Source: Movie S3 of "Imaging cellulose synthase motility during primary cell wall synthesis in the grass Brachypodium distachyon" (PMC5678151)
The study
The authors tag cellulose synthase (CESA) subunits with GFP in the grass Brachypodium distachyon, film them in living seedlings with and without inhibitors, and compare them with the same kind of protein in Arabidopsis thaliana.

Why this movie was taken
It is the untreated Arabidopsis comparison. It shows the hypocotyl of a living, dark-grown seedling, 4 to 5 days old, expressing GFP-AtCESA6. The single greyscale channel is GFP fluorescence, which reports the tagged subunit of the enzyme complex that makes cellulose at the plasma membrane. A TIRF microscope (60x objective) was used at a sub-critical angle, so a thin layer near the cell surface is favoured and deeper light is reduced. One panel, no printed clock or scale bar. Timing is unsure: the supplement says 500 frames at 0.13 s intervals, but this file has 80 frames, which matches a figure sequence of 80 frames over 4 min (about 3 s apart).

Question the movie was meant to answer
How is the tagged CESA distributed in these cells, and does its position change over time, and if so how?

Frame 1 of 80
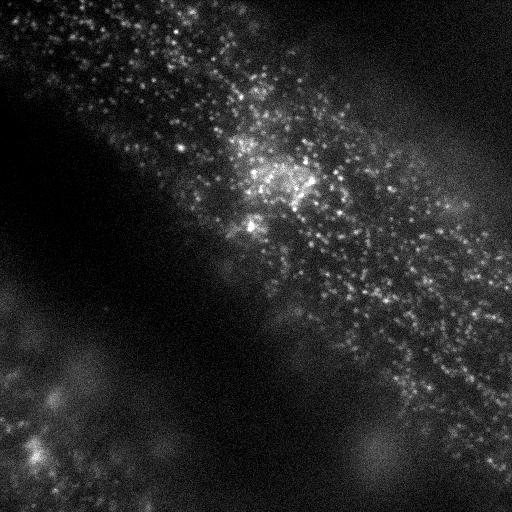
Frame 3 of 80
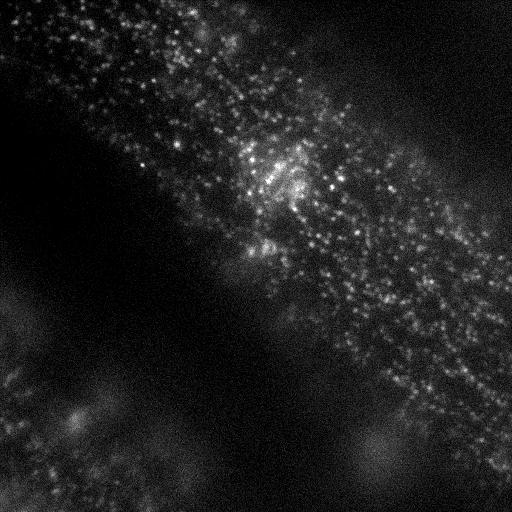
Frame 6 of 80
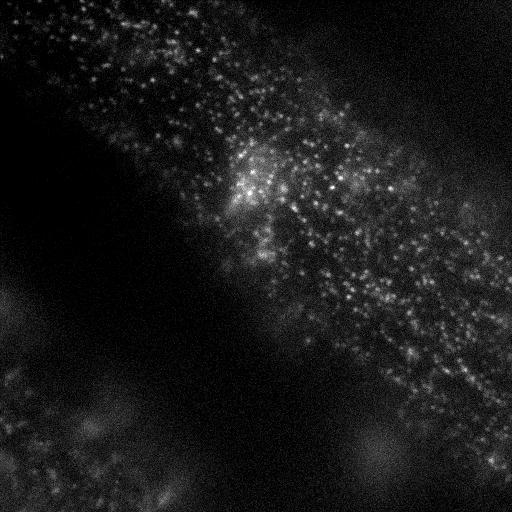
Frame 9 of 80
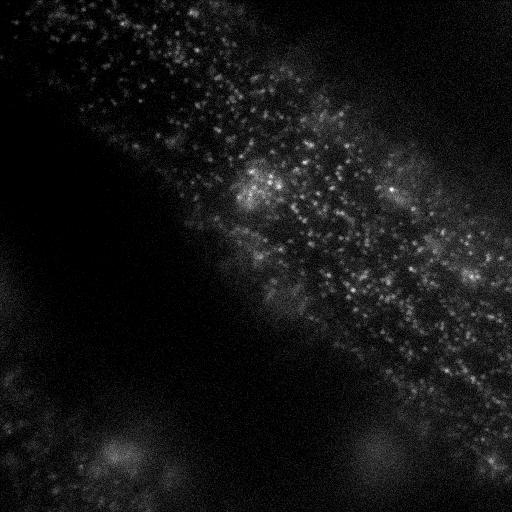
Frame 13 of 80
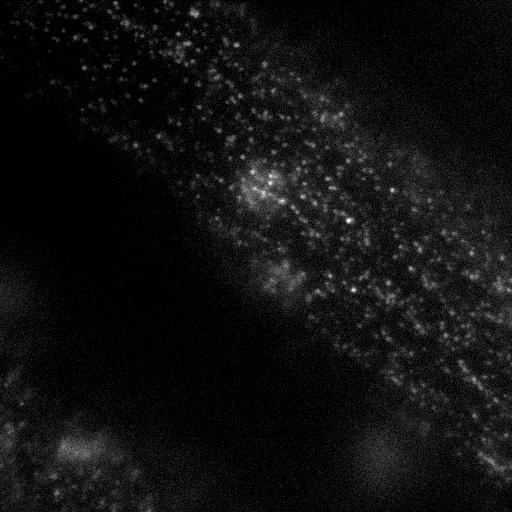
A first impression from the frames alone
A short rod lies steeply across the shared track axis and stays almost in place for at least half the movie. Frames: a narrow rod, a few puncta long, appears at nearly the same place in almost every close-up from frame 1 to about 48, and a broken chain remains there to about 64. It is steeply oblique to the puncta rows, not parallel to them. It shifts far less than the puncta, which move about one width per 23 frames. The notes mention two rods that 'nearly hold their places' but do not explain this one's orientation or persistence. Inference: it could be stalled complexes on a differently oriented microtubule, a microtubule-associated CESA compartment held at the cortex, a membrane or ER-contact structure, or an autofluorescent wall feature. If it is CESA, it is a local exception to both the common axis and the steady motility.

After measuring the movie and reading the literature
Bright rod is enzyme spots moving abreast
A short bright rod that seemed to stay put across the tracks actually slides sideways at the normal speed of the cellulose-making enzyme, so in this one case it is most likely a few ordinary enzyme spots travelling side by side, with spots going the other way at its ends.

In the dark-grown Arabidopsis hypocotyl cell, GFP-CESA6 puncta run both ways along a shared oblique axis. The first reader saw a short rod lying steeply across that axis and judged it nearly stationary. The rod is real: about 1.2 µm long, present from frame 1 to about 48, then a bent chain to about 64. It lies about 60 degrees off the local tracks. This is one rod in one cell.

The stillness is not real. Its centre slides left by 9 pixels in 63 frames. Sampled along the track axis, its middle moves at 0.14-0.17 pixels per frame, against a median of 0.15 for left-moving puncta. At 3 s per frame and a pixel size taken from the figure's scale bar this is about 180-220 nm/min, inside the paper's distribution (184 ± 86). Puncta heading the other way join its top and bottom, which holds the outline's ends in place. Drift is negligible.

Three results limit this. The part at y 240-242 moves more slowly. A free velocity search fixes the sideways motion but not the motion along the rod, and beats a static rod by only 5-19%. And the beads, four or five peaks, are mostly poorly resolved. Travel along the shared axis rests on one core punctum tracked to frame 80 and on bead peaks that shift upward. That the rod consists of separate complexes is therefore inferred.

The best account is a few ordinary complexes moving abreast; they tilt, shear and break up after frame 45. A stalled group or a wall feature would not drift at this speed. An elongated CESA-bearing compartment is unlikely but cannot be excluded without tubulin, ER or untagged controls.

Is the alignment special? Sliding strips of the image along the axis matched the rod in 4 of 417 trials for its own window and 0 of 79 over six windows. This counts against simple chance, but the test was built after seeing the rod. Among eleven candidates inspected in five other movies none is a travelling rank; a beaded row in the root movie stays still near a cell end. A coupled rank is thus possible (10%) but rests on one example.

The source paper does not discuss the rod; Fig 2f shows an unmarked smudge there. It already reports bidirectional motion and warns that adjacent or crossing particles are likely to be lost from tracking. The stalled-structure reading is not supported; what remains is ordinary motility in an eye-catching arrangement.

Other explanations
1. Stalled complexes on a differently oriented microtubule, about 2%: the rod is not stalled. No tubulin channel.
2. Microtubule-associated CESA compartment, Golgi tail, or another elongated CESA-bearing body, about 5%: for, beads are poorly resolved and the early rod looks smooth, and its motion along its own length is poorly constrained; against, steady sideways drift near 180-220 nm/min for about 3 min, opposite traffic at the ends, late shear.
3. ER-contact or other membrane fold, about 2%: CESA-speed drift would be a coincidence; no ER marker.
4. Autofluorescent wall feature, drift or camera artefact, about 1%: moves against half its neighbours, dims with them; no untagged control.
5. A truly coordinated rank (co-delivered or mechanically coupled complexes), about 10%: for, about 45 frames of coherence and a rarer-than-null alignment; against, y 240-242 slower, shear and break-up, no travelling equivalent in 5 movies.

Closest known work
Nearest: PMC5678151 (source, opened): same cell, bidirectional puncta at the same speeds. Left over: a steep side-by-side rank of a few puncta in 1 place, not discussed. PMC10656550 (opened, passages): CESAs move bidirectionally along linear tracks with microtubules; Golgi tails and SmaCC/MASCs anchor to microtubules or follow depolymerising ends; the rod instead drifts sideways at complex speed. PMC6161165 (opened, passages): high-precision tracking; my terms found no side-by-side rank. PMC9477734 (opened, my terms gave no match; only its abstract was seen). Searches for coordinated, abreast or rod-shaped CESA found no direct match; titles and abstracts only, so weak evidence of absence.

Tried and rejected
Immobility: rejected. Drift: rejected. Fixed autofluorescence: rejected by motion, supported by dimming. Fortuitous alignment: kept, although the alignment null goes against it (4/417 and 0/79). Free velocity search: did not fix the heading, with only a small gain over static. Bead test: 4-5 peaks, mostly weak. S2 beaded row as a repeat: rejected because it stays put near a cell end. My first statement of 'five ridges' is corrected: six overlapping sample lines, not independent particles. First-frame dimness (0.65) unexplained.

